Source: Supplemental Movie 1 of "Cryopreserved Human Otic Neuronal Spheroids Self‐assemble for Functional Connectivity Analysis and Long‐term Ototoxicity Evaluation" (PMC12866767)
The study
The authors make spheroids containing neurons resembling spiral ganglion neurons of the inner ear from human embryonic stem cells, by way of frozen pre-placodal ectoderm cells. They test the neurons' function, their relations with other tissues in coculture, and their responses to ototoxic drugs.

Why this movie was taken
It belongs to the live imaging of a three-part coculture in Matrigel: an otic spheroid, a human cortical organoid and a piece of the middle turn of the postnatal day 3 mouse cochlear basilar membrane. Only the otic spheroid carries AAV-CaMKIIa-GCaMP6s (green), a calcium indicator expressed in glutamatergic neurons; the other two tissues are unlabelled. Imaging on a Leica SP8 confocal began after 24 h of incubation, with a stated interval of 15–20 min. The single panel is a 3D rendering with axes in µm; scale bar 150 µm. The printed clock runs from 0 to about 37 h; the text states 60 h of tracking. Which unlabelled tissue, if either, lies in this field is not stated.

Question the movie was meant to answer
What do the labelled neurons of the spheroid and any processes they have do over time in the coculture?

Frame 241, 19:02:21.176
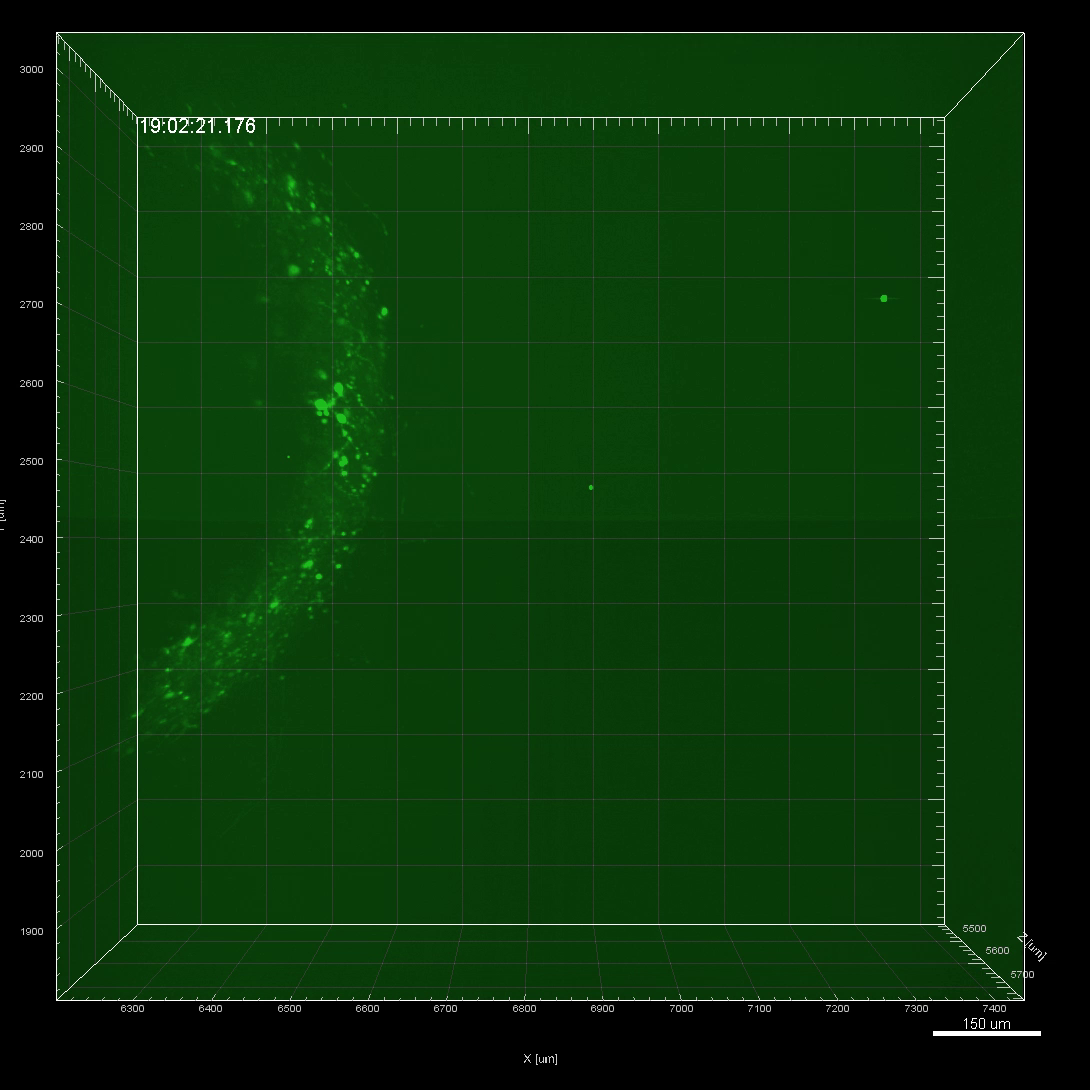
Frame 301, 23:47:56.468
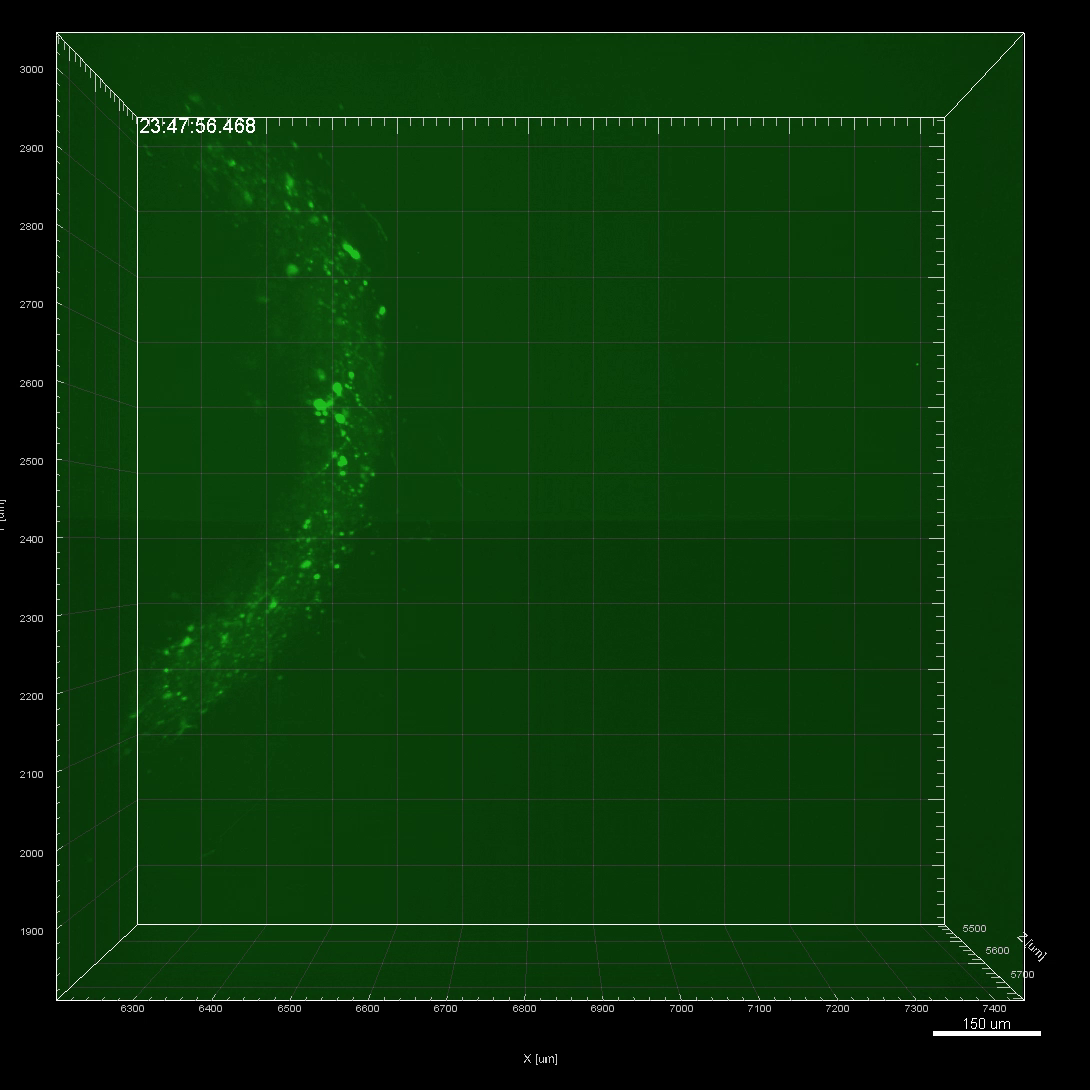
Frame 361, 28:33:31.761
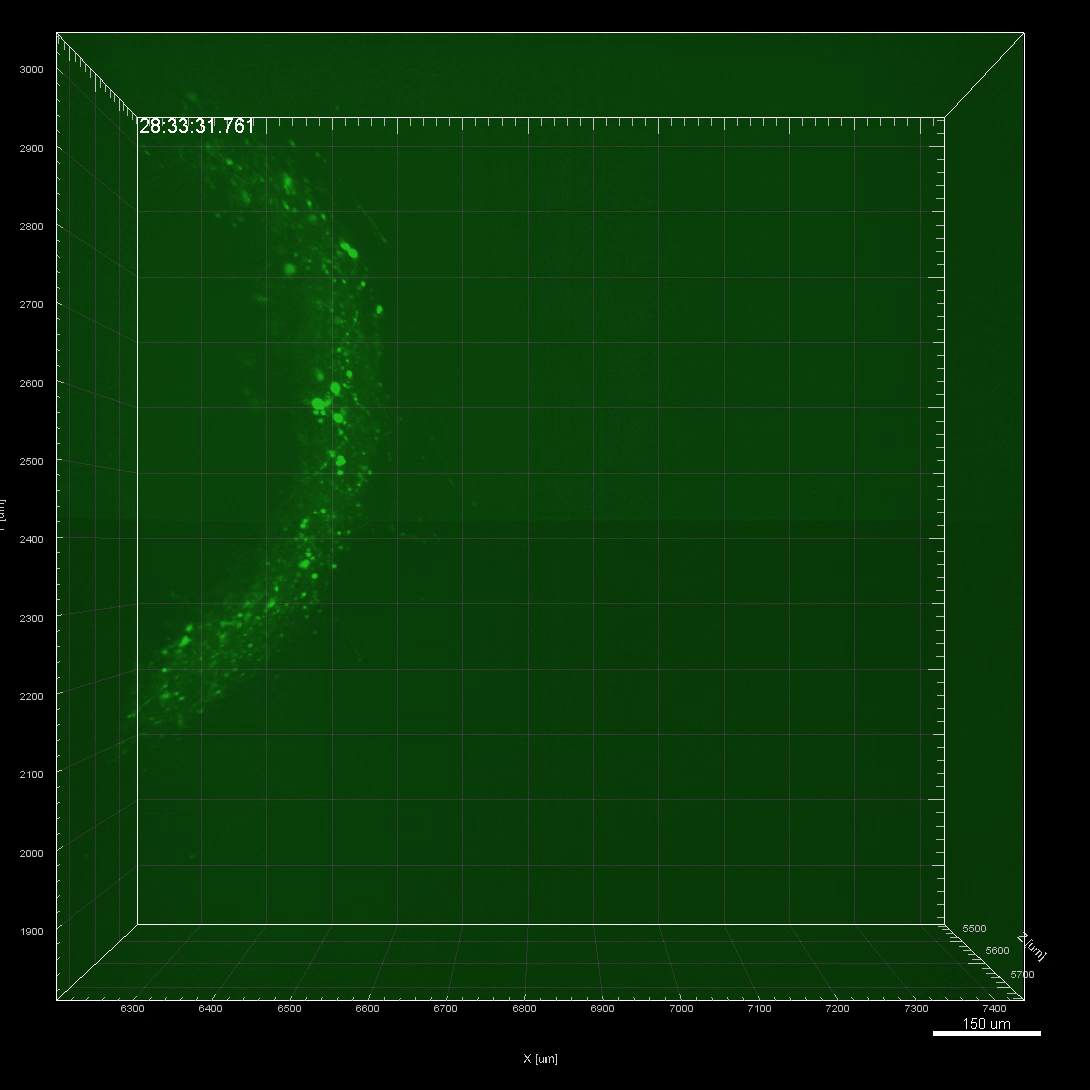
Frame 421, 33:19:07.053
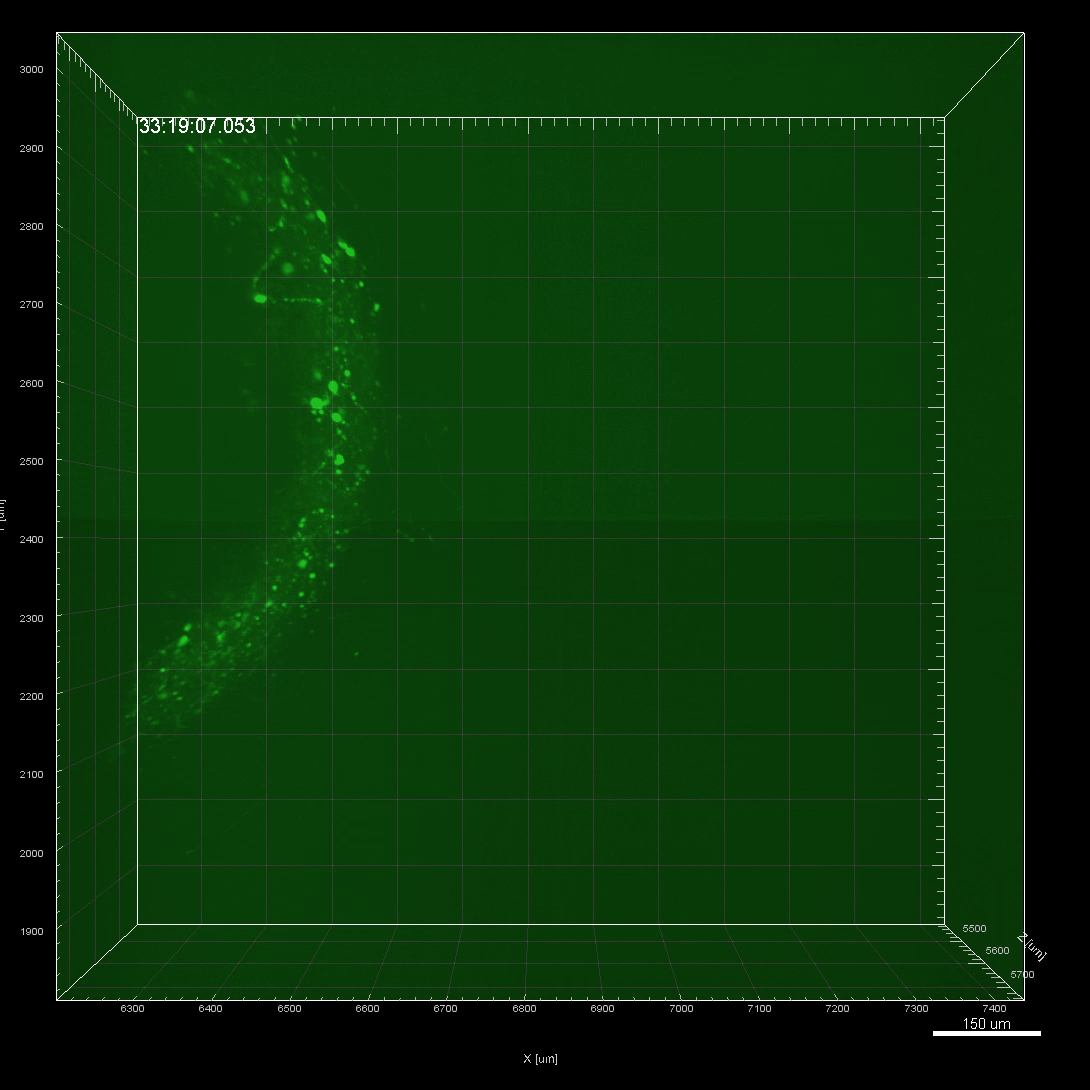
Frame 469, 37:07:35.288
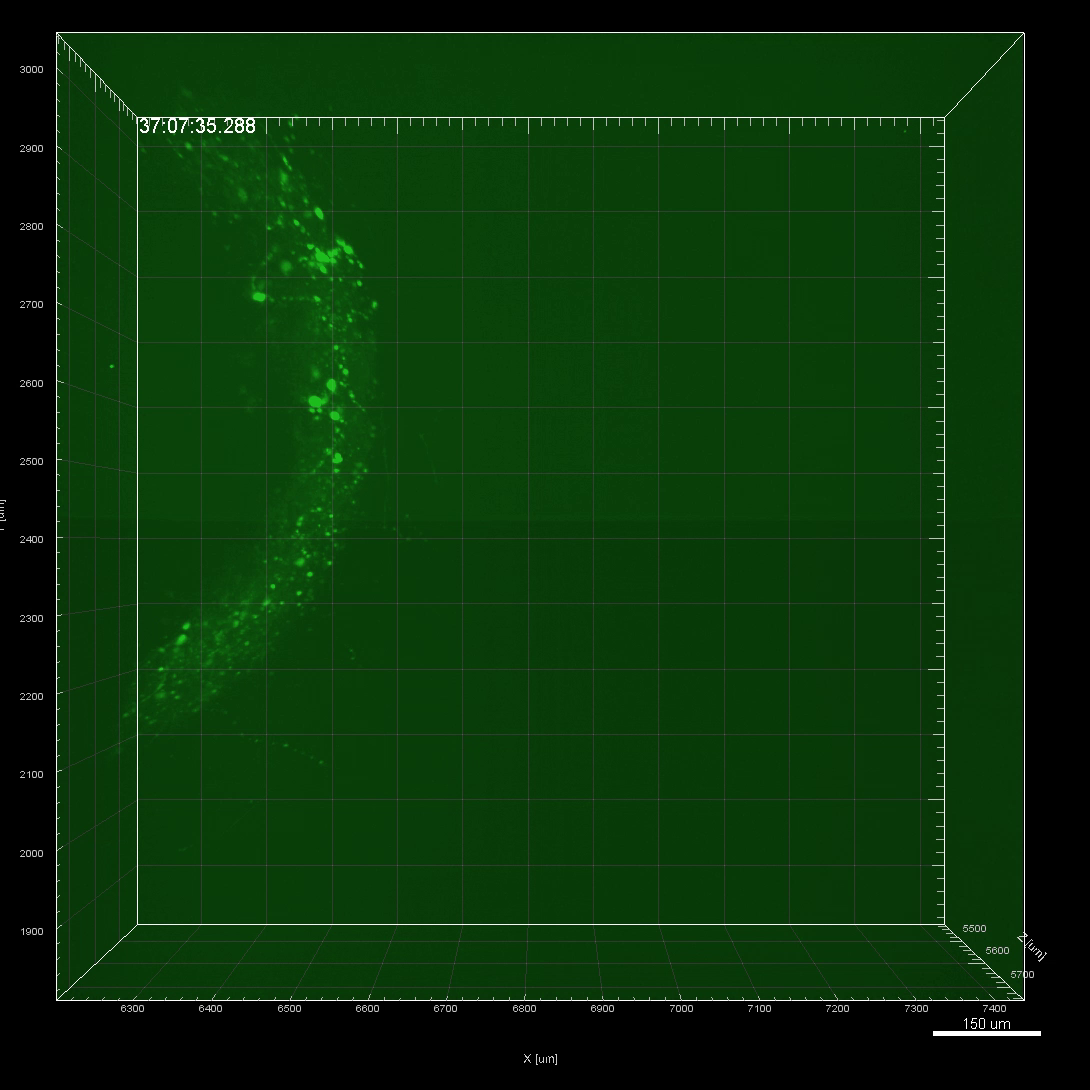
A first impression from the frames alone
A long, previously invisible neurite lights up and is beaded within about an hour. Seen: a bright tip appears at about 35:30, a continuous neurite about 190 µm long links it to the spheroid by 36:15, and it is a row of beads by 37:07. The tip becomes visible before the shaft. Inference: if calcium is the cause, the rise may have started at the far end and moved toward the soma, suggesting a distal trigger such as local membrane damage or contact with something unlabelled. It also implies that GCaMP brightness misses a hidden population of long neurites, so the movie underestimates outgrowth. Growth over this whole length in 45 min is unlikely at the rates seen elsewhere here (up to about 30 µm/h).

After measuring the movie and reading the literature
Long neurites suddenly light up, then bead
In two movies of human inner-ear neuron clusters, five thin nerve fibres that could not be seen before suddenly brightened and became rows of separate bright beads within about two hours, which looks more like fibres breaking down than growing, although the cause was not tested.

Five neurites in the two movies (1 in Movie 1, 4 in Movie 2) pass from no visible trace to rows of bright beads. What they lack comes first: no calcium-independent label, death marker or raw stack exists, so calcium, prior existence and death are inferred, and averaging before onset found no firm trace of the neurites.

In Movie 1 a tip is present from frame 449 (35:32), the shaft from 457 (36:10) and beads from 469 (37:07), along about 180-210 µm, with the spheroid still. The shaft and beads appear exactly at compression keyframes, which fall every 57 min, whereas stacks update every 15 min. The shaft may be as old as the tip, so the first reader's order is not secure. The movie ends too soon to test recovery.

Movie 2 tests the rest. In the event at 9 h the shaft jumps from 0 to 7 grey levels between two stacks, then fades to zero over about five hours while beads grow. A shaft lit before beading is clear in 2 of 5 events, weak in 1, and only partial in 2. No shaft returns in the 4 of 4 events with follow-up, three of them measured 16-28 h after onset; the same measure readily detects a living neurite's shaft. Growth would need hundreds of µm per hour, against 9.7 for a tracked tip that kept advancing beside the 9 h event. Rise is distal-first clearly in 1 of 5 and possibly in another, near-simultaneous in 2, undecidable in 1; none clearly begins at the soma. A general distal trigger is therefore not supported.

The best reading is spontaneous axon breakdown with calcium-rich swellings (about 0.65). Against it: beads stay bright for up to about 24 h, longer than published spheroids, and two events show little shaft brightening. Stress-induced varicosities and redistribution of the indicator protein remain possible. Light, indicator burden, trophic lack and pruning cannot be separated as causes.

The paper uses the movies only to show outgrowth; Fig. 6b stops at 12 h and shows advancing tips. The nearest known result is in mouse sensory axons, where GCaMP rises before spheroids form after NGF withdrawal; cut sympathetic axons also gather calcium in beads. What remains new is the setting, and a caution: in these movies a neurite that suddenly appears may be failing rather than arriving.

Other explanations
1. Varicosities from mechanical or osmotic stress, possibly without death: about 0.18. For: known to be rapid and partly reversible; gel and beads drift here. Against: no shaft return in 4 of 4 events followed; a neighbouring tip keeps advancing.
2. Redistribution of GCaMP protein into swellings or organelles without a calcium rise: about 0.08. For: the beads stay bright for up to about 24 h, longer than the published spheroids, and the middle and bottom events show little shaft brightening. Against: frame-37 shaft brightens from about 0 to 7 before the beads grow.
3. Activity in a healthy neurite, beads as boutons: about 0.05. Against: lasts for hours, shaft signal lost.
4. Neurite moving into the imaged depth: about 0.03. Against: fixed track, line turns into beads, spheroid registered.
5. Growth: <0.01.
6. Codec alone: <0.02 for the events (3 of 4 Movie 2 onsets are off keyframes; frame 37 is on one, but its jump of 7 grey levels is far above the detail normally withheld). About 0.6 likely to explain the apparent tip-before-shaft delay in Movie 1.
Phototoxicity, indicator or virus burden, trophic lack and pruning are causes within the main reading and cannot be told apart.

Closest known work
Nearest: PMC6399429 (opened). Mouse DRG axons, GCaMP6f every 10 min after NGF withdrawal: signal rises about 2 h before membrane spheroids and peaks in the last 40 min. Same: brightening then beads on this time scale. Differs: mouse, imposed deprivation.
PMC7508847 (opened): cut mouse sympathetic axons, calcium concentrates in spheroids that rupture; no obvious calcium wave outside spheroids. Same: bright beads, dark gaps. Differs: injury, early rupture; here some beads last about 24 h.
PMC7886671 (opened): rapid, partly reversible varicosities; supports rival 1.
PMC9699699 (opened): prolonged GCaMP expression damages neurites; possible cause.
PMC8973397 (opened, a check, no passage matched; abstract): calcium rise before fragmentation of cut DRG axons.
Searches on otic neurites found no such report.
Left as new: occurrence without imposed injury in human otic neurites in coculture, and the caution for reading these outgrowth movies.

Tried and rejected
Drift or focus jump: Movie 1 <=0.5 px; Movie 2 at most 0.6 px at frames 130, 136 and 144-147, but 1.7-2.4 px apparent steps at frames 120, 129, 135 and 143, the last coinciding with the top onset. Growth: rejected by speed. Pre-existing signal: not found. Movie 2 pre-onset means -0.07 (null sd 0.09), 0.17 (0.08, marginal), 0.06 (0.11) for bottom, middle, top; this neither supports nor excludes a dim neurite. The small tip near (355,650) in Movie 1 becomes two spots by frame 470; not counted. A check failed on an import.

